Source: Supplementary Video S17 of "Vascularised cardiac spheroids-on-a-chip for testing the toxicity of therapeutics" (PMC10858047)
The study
The authors make spheroids from human iPSC-derived cardiomyocytes, primary human cardiac endothelial cells and cardiac fibroblasts (4:2:1, about 3800 cells each), culture them in suspension or within vascularised microfluidic chips, and compare their responses to a drug.

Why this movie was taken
It is part of the drug test with vandetanib, a tyrosine kinase inhibitor. Spheroids were filmed before and at set times up to 120 min after adding drug or carrier (0.1% DMSO), and beats were counted by eye. This clip is the 120 min recording at 10 µM vandetanib, after 10 days of culture. The supplement says the spheroid is in a chip, but it repeats the wording of the previous set (S12-14); this set may instead show suspension culture, so the format is uncertain. Single bright-field view, 10X objective, no fluorescent marker. Videos were shot at 60 frames per second; the playback speed of this file is unknown. No clock or scale bar.

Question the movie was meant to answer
Does the spheroid contract at this time after drug addition and, if so, how often?

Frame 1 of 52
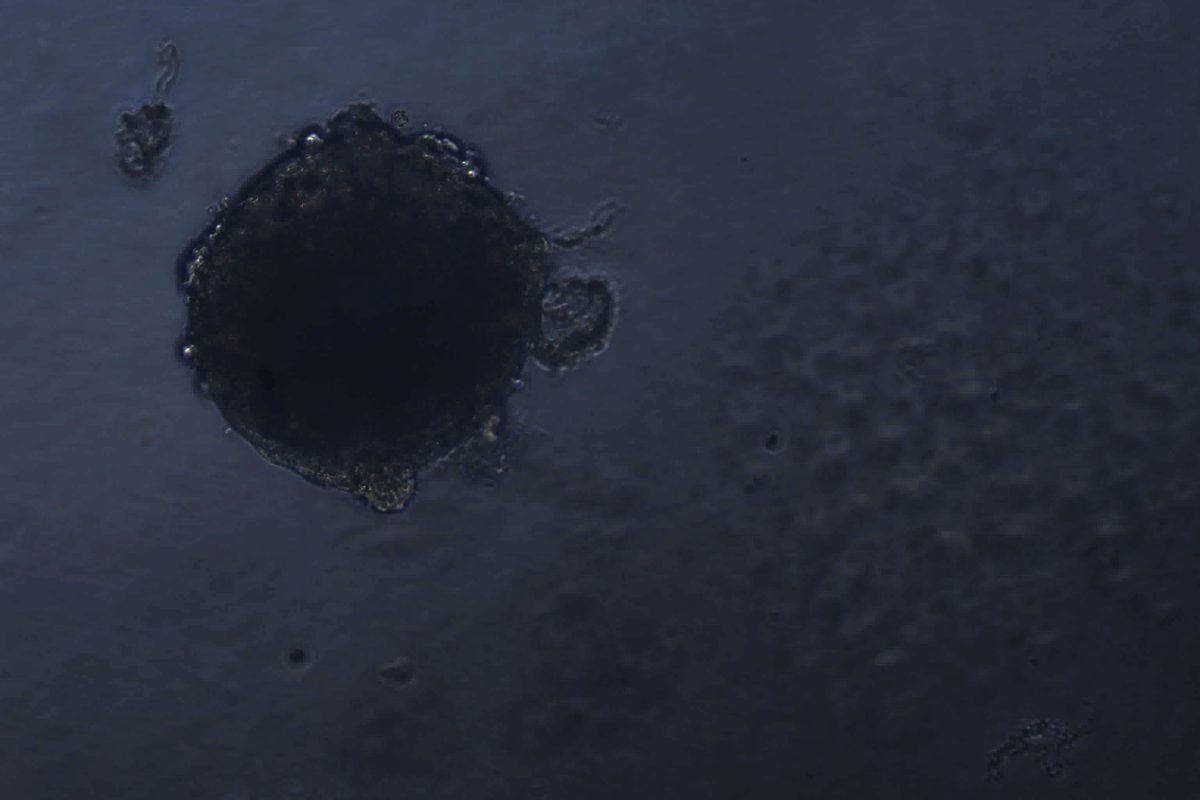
Thousands of human cardiac cells have packed into one compact tissue here: iPSC-derived cardiomyocytes that generate force, with endothelial cells and fibroblasts that support them and lay down matrix. In such spheroids, spontaneously active cardiomyocytes typically depolarise, gap junctions spread the action potential, and calcium entering through L-type channels triggers further release from the sarcoplasmic reticulum. Myosin then pulls on actin and the whole tissue shortens; repolarising potassium currents, including hERG, reset it for the next beat.

Vandetanib inhibits VEGFR2, EGFR and RET, but in other human iPSC-cardiomyocytes it also half-blocks hERG at about 1 µM and sodium current at about 3 µM, while calcium current in rat myocytes needs about 33 µM (PMC5891061). At 10 µM, repolarisation and the sodium-driven upstroke are therefore the likelier targets. After 120 min, the test is whether excitation and contraction still occur, and how often.

The spheroid remains cohesive: its core is too thick and dense to pass light, and its rim is mostly continuous. Granular lobes, rounded refractile cells, a thin strand and a side lobe with a dense border project from its surface, and a separate clump lies nearby. These may be loosely attached or shed cells, possibly dying, but they cannot be blamed on vandetanib: similar clumps and strands surround the carrier-treated spheroid at 120 min, and refractile rim cells and a free clump appear in the pre-drug recording. An intact outline does not show electrical activity, and one frame cannot distinguish a quiescent tissue from one resting between beats. Rhythmic inward movement of the rim and its appendages would reveal contraction.

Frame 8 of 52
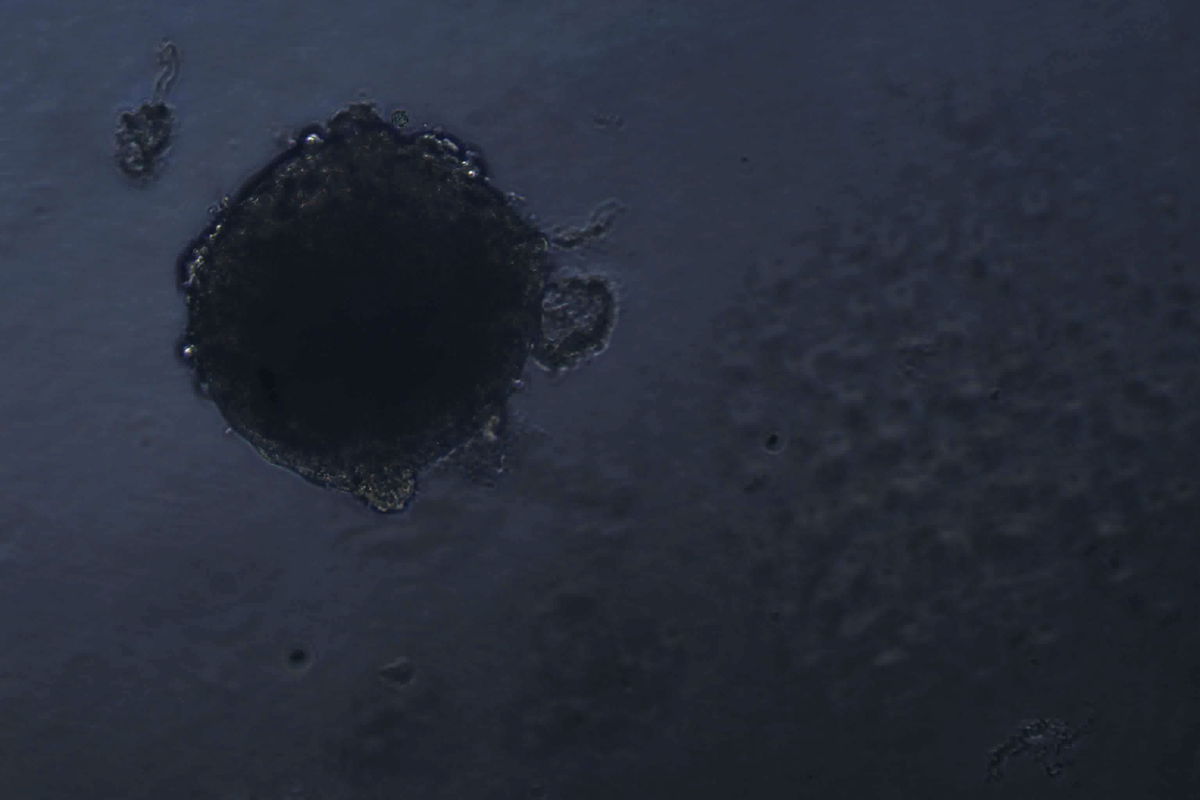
The spheroid shows no contraction over this interval: its rim, the granular lobe and the dense-bordered side lobe hold their positions relative to one another and to the detached clump nearby. Shortening of the cardiomyocytes would pull the rim inward and tug on these loosely held appendages, so any coordinated shortening here was absent or too small to see.

The frames cannot be 1/60 s apart. The pre-drug recording of this series beats every 9 frames or so, which at that spacing would be nearly 400 beats per minute, far too fast for human cardiomyocytes. The spacing is probably closer to a tenth of a second, so the stillness has lasted somewhat under a second. It is already a little longer than the relaxed phases between beats in the earlier recordings, which last at most five or six frame steps, but one slow pause could still explain it.

Quiescence from vandetanib remains only a possibility. One route is hERG block leaving cells too depolarised to fire: the hERG blocker E-4031 made 13 of 21 human iPSC-cardiomyocyte clusters inexcitable this way (PMC3396384). Electrical activity with little force would look the same.

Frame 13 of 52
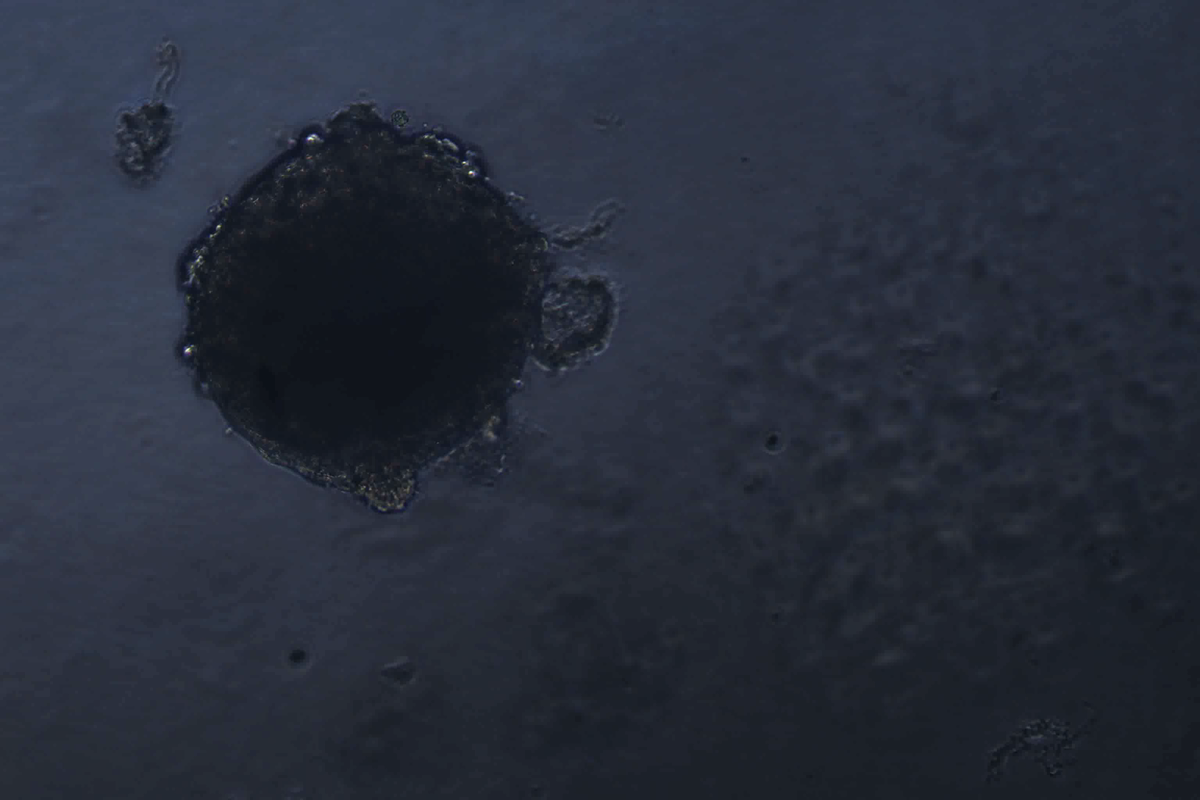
The spheroid still shows no contraction: its rim stays in place, and the side lobe and the thin strand beside it keep the same shape and distance from the tissue edge and from the detached clump. No patch of the visible edge twitches by itself either, so there is no sign of local groups of cardiomyocytes beating out of step, as might be seen if excitation persisted but failed to spread through the tissue. Small contractions inside the opaque core could still go unseen.

The quiet stretch now spans thirteen frames. That is longer than one whole beat cycle in the pre-drug recording, about 9 frames, and about one cycle in the recording 3 min after the drug, about 12 frames, if all were saved at the same rate. A tissue keeping the pre-drug rhythm should therefore have beaten once by now. A slowed rhythm remains as plausible as arrest. The stillness does make it unlikely that the spheroid was in the middle of a strong contraction or relaxation.

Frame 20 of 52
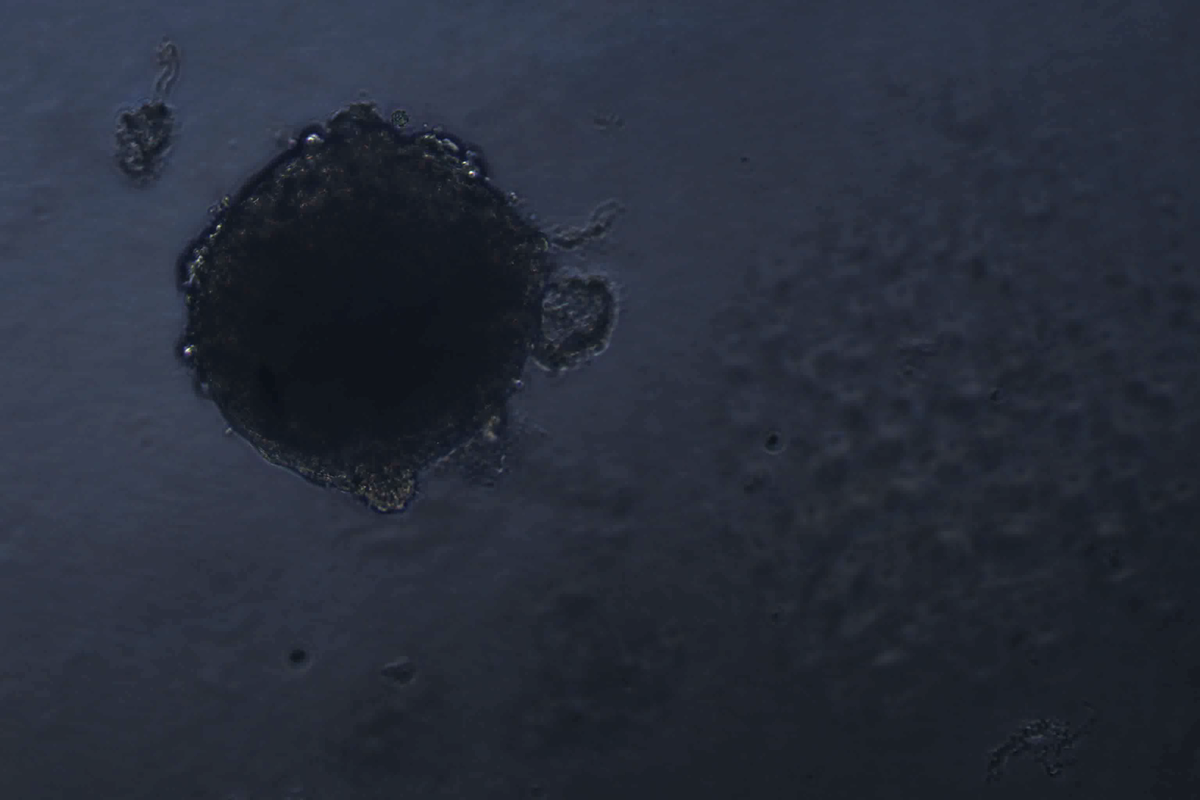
The spheroid remains mechanically quiet: the cardiomyocytes produce no visible shortening, and the bright rounded cell on its flank, the thin rim and the granular lobe below all keep their positions relative to nearby loose cells. The tissue does not slowly tighten or loosen either, so nothing suggests that it is developing a contracture or relaxing from one.

The twenty frames so far cover about two pre-drug beat cycles, if the recordings share a frame rate. In both the pre-drug and the 3 min recording each beat moves the rim over several successive frames, so a beat of similar size would not have slipped between frames here. An unchanged pre-drug rhythm is now unlikely. A longer pause between beats still fits, as does arrest or excitation with too little force to move the rim. Vandetanib's block of ion channels could contribute to any of these, but the stillness alone cannot separate them.

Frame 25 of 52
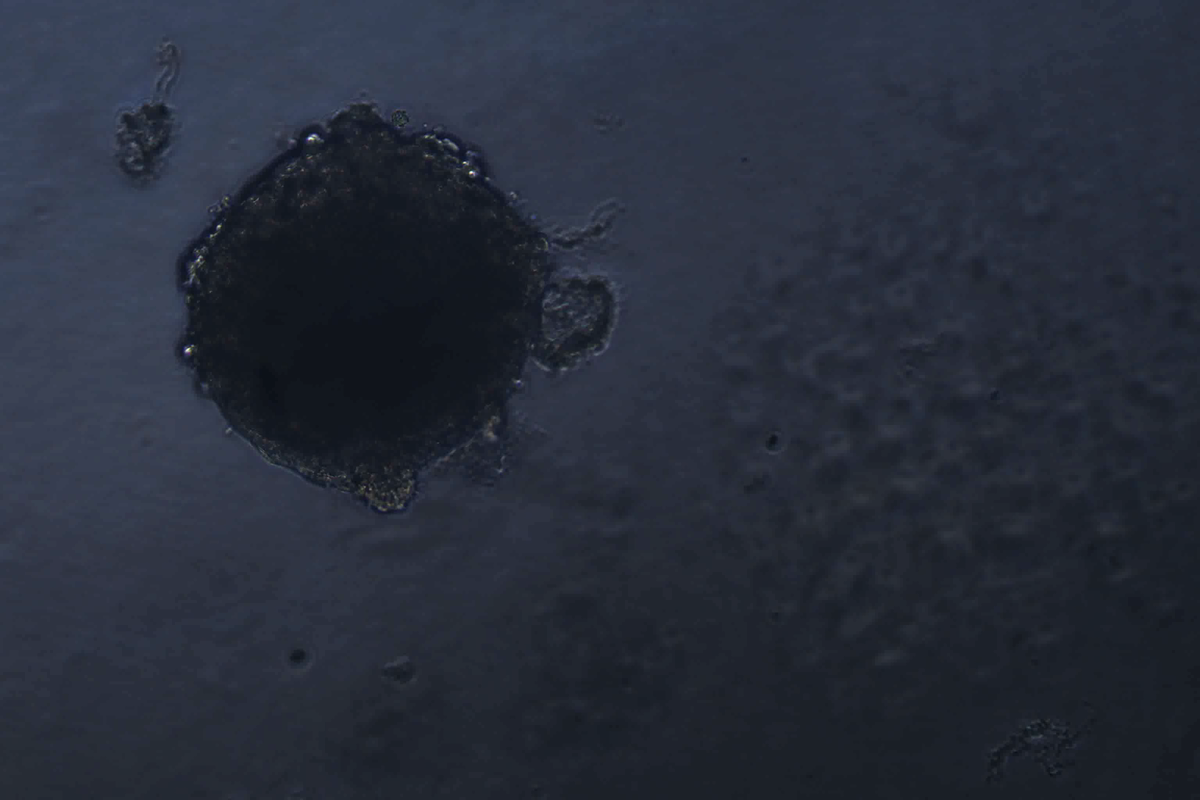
The spheroid again shows no visible beat: its cardiomyocytes do not shorten enough to draw in the rim, and the side lobe and neighbouring strand stay anchored without bending. The rounded cell lying free beyond the appendage also stays put. A strongly beating spheroid might rock or stir the medium enough to nudge such loose neighbours, so their stillness weakly supports the absence of a forceful beat, although a cell stuck to the substrate would not move anyway.

The quiet period now covers about two cycles of the rhythm recorded 3 min after the drug, and about three cycles of the carrier-treated spheroid at 120 min, which beats every 8 frames or so. Time in the medium and DMSO are therefore poor explanations for the stillness, although these may be different spheroids. A rhythm much slower than at 3 min, arrest, or excitation that produces too little force to see all still fit.

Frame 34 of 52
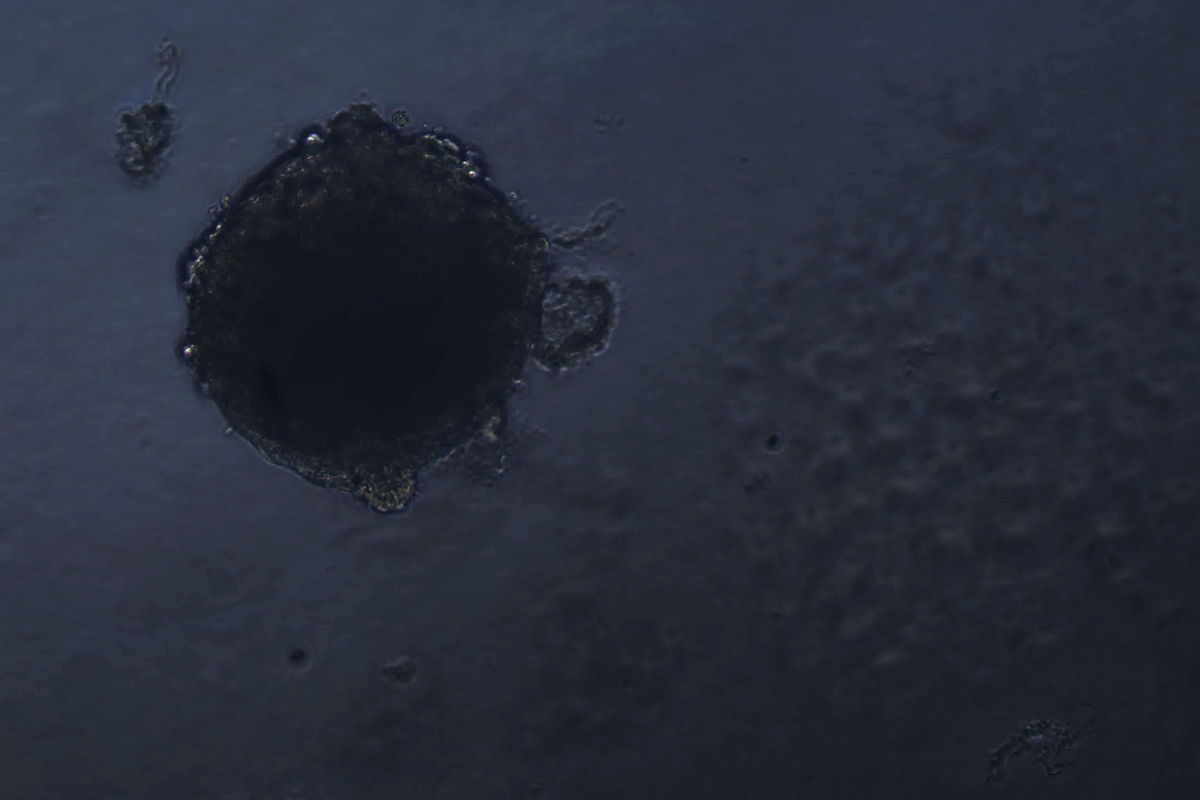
The spheroid still does not visibly beat: its cardiomyocytes produce no detectable shortening, and the small bright cell on its flank, the thin lower rim and the granular lobe stay in register with the loose cells lying nearby.

The length of this pause now says something about rhythm. It spans about three and a half pre-drug cycles, so if the frame rates match, a steady visible rhythm would have to run at less than a third of the pre-drug rate. In other human cardiomyocyte preparations, hERG block prolongs repolarisation and can trigger early afterdepolarisations; 3 µM vandetanib did so in human iPSC-cardiomyocytes (PMC5891061). Afterdepolarisations can drive small extra contractions, and no mechanical sign of them appears here, although depolarisations that generate little force would be missed.

A much slower rhythm, arrest and weak excitation–contraction coupling all remain possible. The preserved outline shows that the tissue still holds together, but not whether its cardiomyocytes are viable or electrically active.

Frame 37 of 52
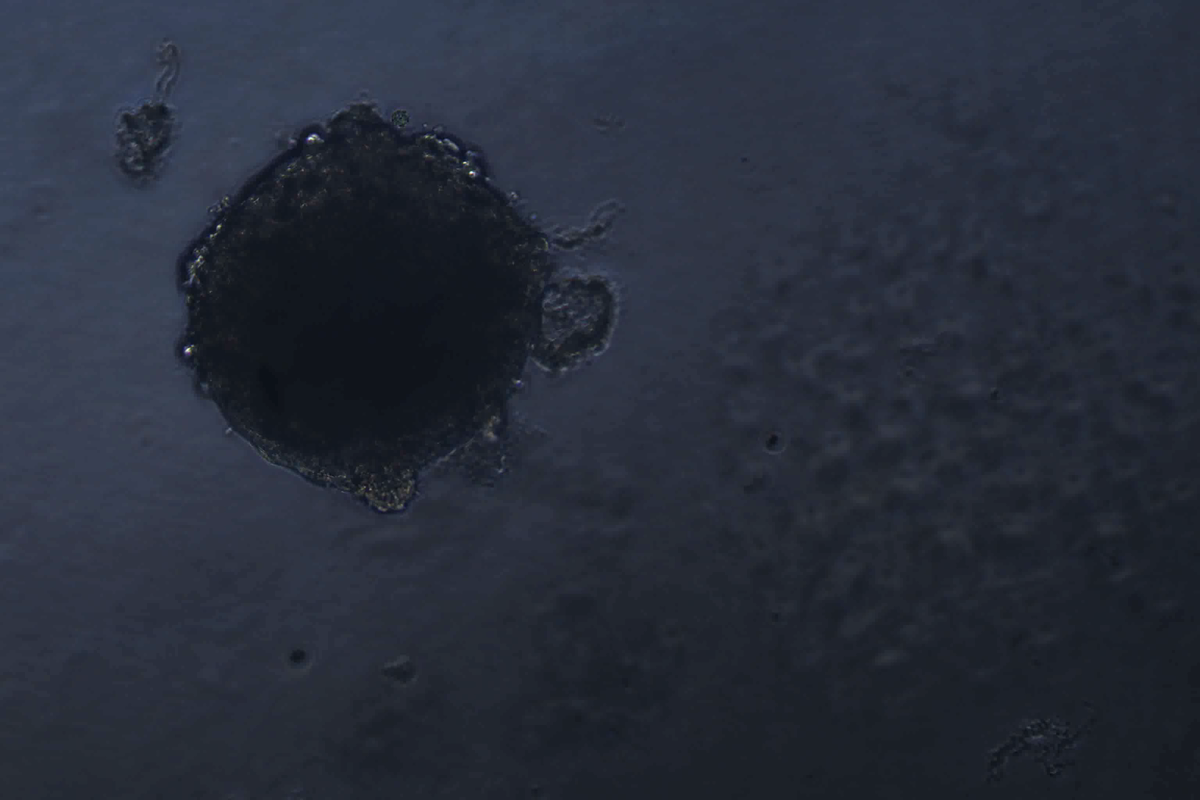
The spheroid stays mechanically quiet: its cardiomyocytes do not visibly shorten, and the refractile cells along the rim keep their spacing from one another and from the detached clump beside the tissue. A twitch begins when calcium release lets myosin pull on actin, so its first sign would be these surface cells moving inward together, and no such onset appears.

These few frames bring the pause to about four pre-drug cycles and three cycles of the rhythm seen 3 min after vandetanib. The tissue has therefore stayed still through several times when it would have beaten at the earlier pace, which strengthens the case for arrest or marked slowing. Excitation with too little force to move the rim remains possible too.

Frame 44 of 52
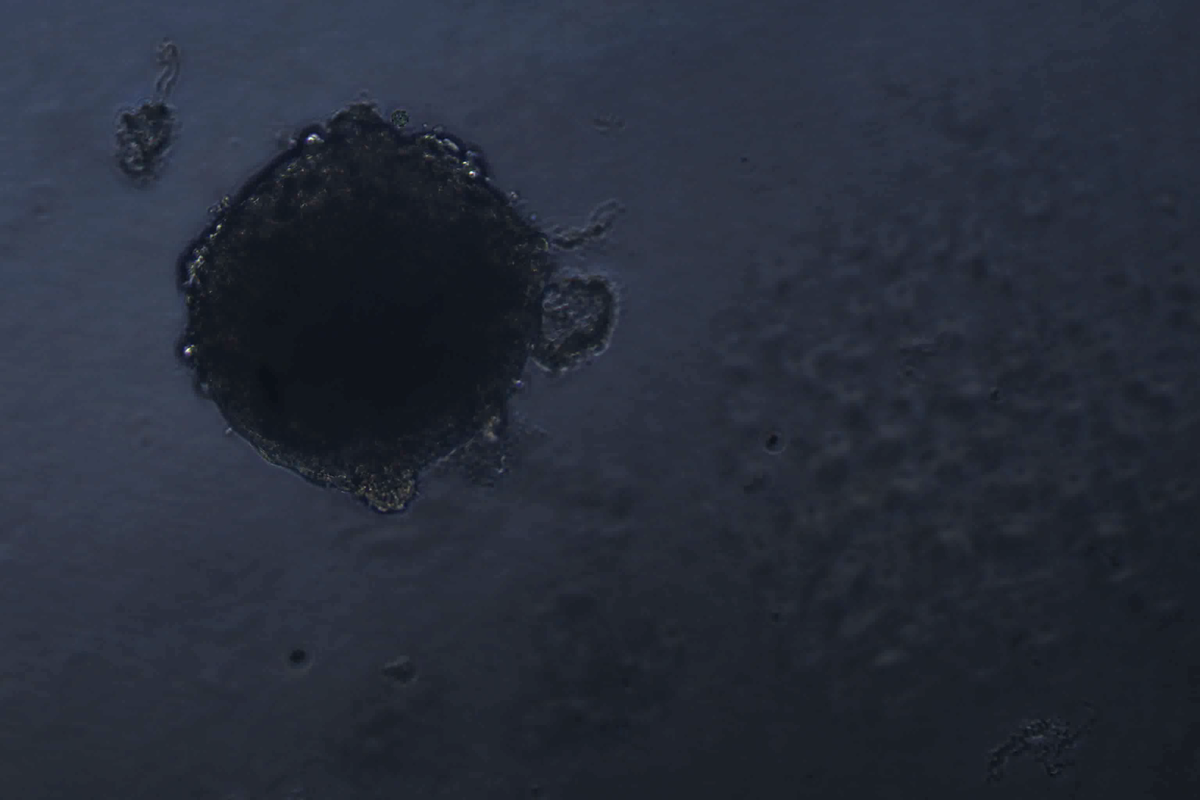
The spheroid remains mechanically quiet: its cardiomyocytes do not visibly shorten, and the bright surface cell, thin rim and granular lobe keep their positions relative to the free cells beside them.

The pause now spans more than four pre-drug cycles. In other human iPSC-cardiomyocyte clusters the spontaneous rate averages about 50–70 beats per minute, with wide variation (PMC3396384). If the pre-drug spheroid beat near 60 per minute, these frames cover between four and five seconds, and a steady visible rhythm could not now exceed about 13 beats per minute. An unaffected rhythm therefore no longer fits, unless this file was saved at a much faster frame rate than its companions.

Arrest under vandetanib is compatible with the stillness but not shown by it. Reduced sodium current could stop cells reaching threshold, and hERG block could hold them too depolarised to fire again. The pre-drug tissue did beat, but its recording may not show this same spheroid.

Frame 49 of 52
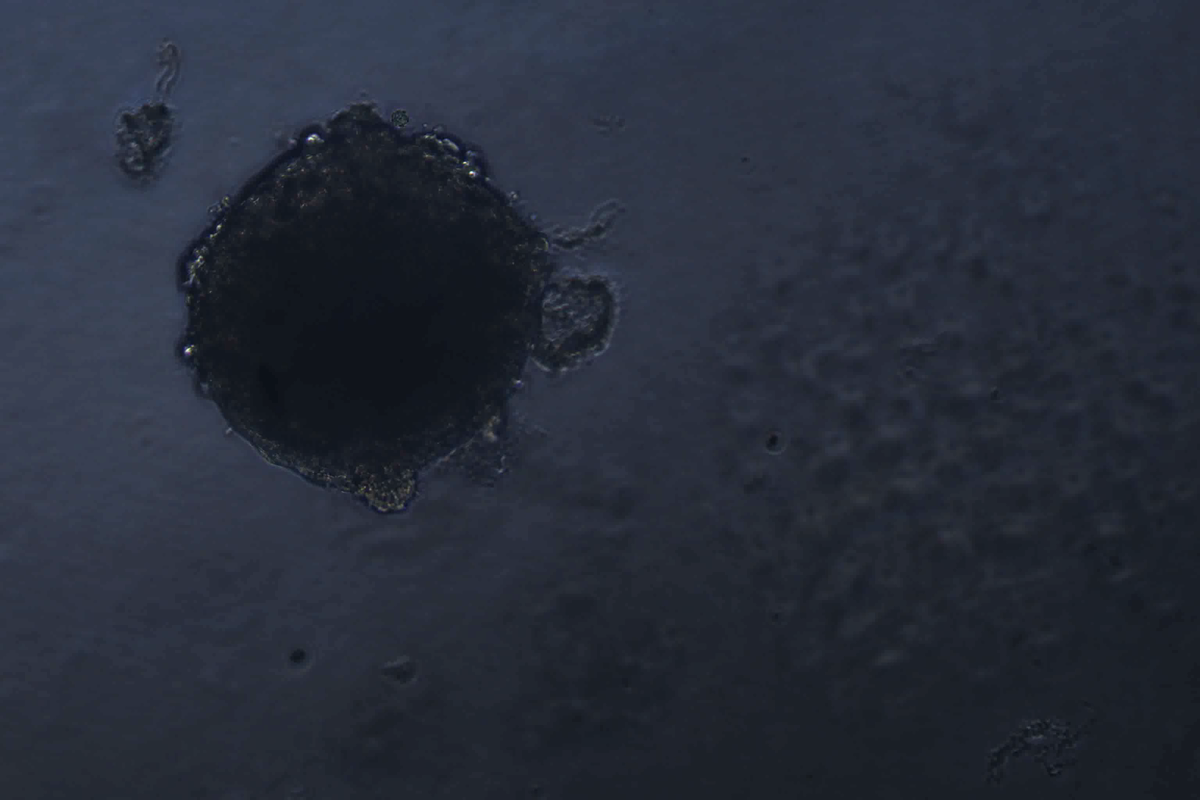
The spheroid goes through another interval without a visible beat: its cardiomyocytes do not draw the rim inward, and the refractile surface cells and granular lobe keep their spacing from the detached clump. The count so far is therefore zero visible beats.

The quiet stretch now covers about five pre-drug cycles, four cycles of the 3 min rhythm and six cycles of the carrier control at 120 min. If the recordings share a frame rate, a steady, visible rhythm would have to be below about a fifth of the pre-drug rate. A strong inhibition of beating is now the better reading than an ordinary pause, although occasional isolated beats between long pauses could still be missed.

Counting beats by eye measures only the mechanical output. Cells that no longer fire, perhaps because sodium current is reduced or the membrane stays depolarised, would look the same as cells that fire but release too little calcium to move the tissue. A calcium dye or voltage recording would separate these; the stillness here cannot.

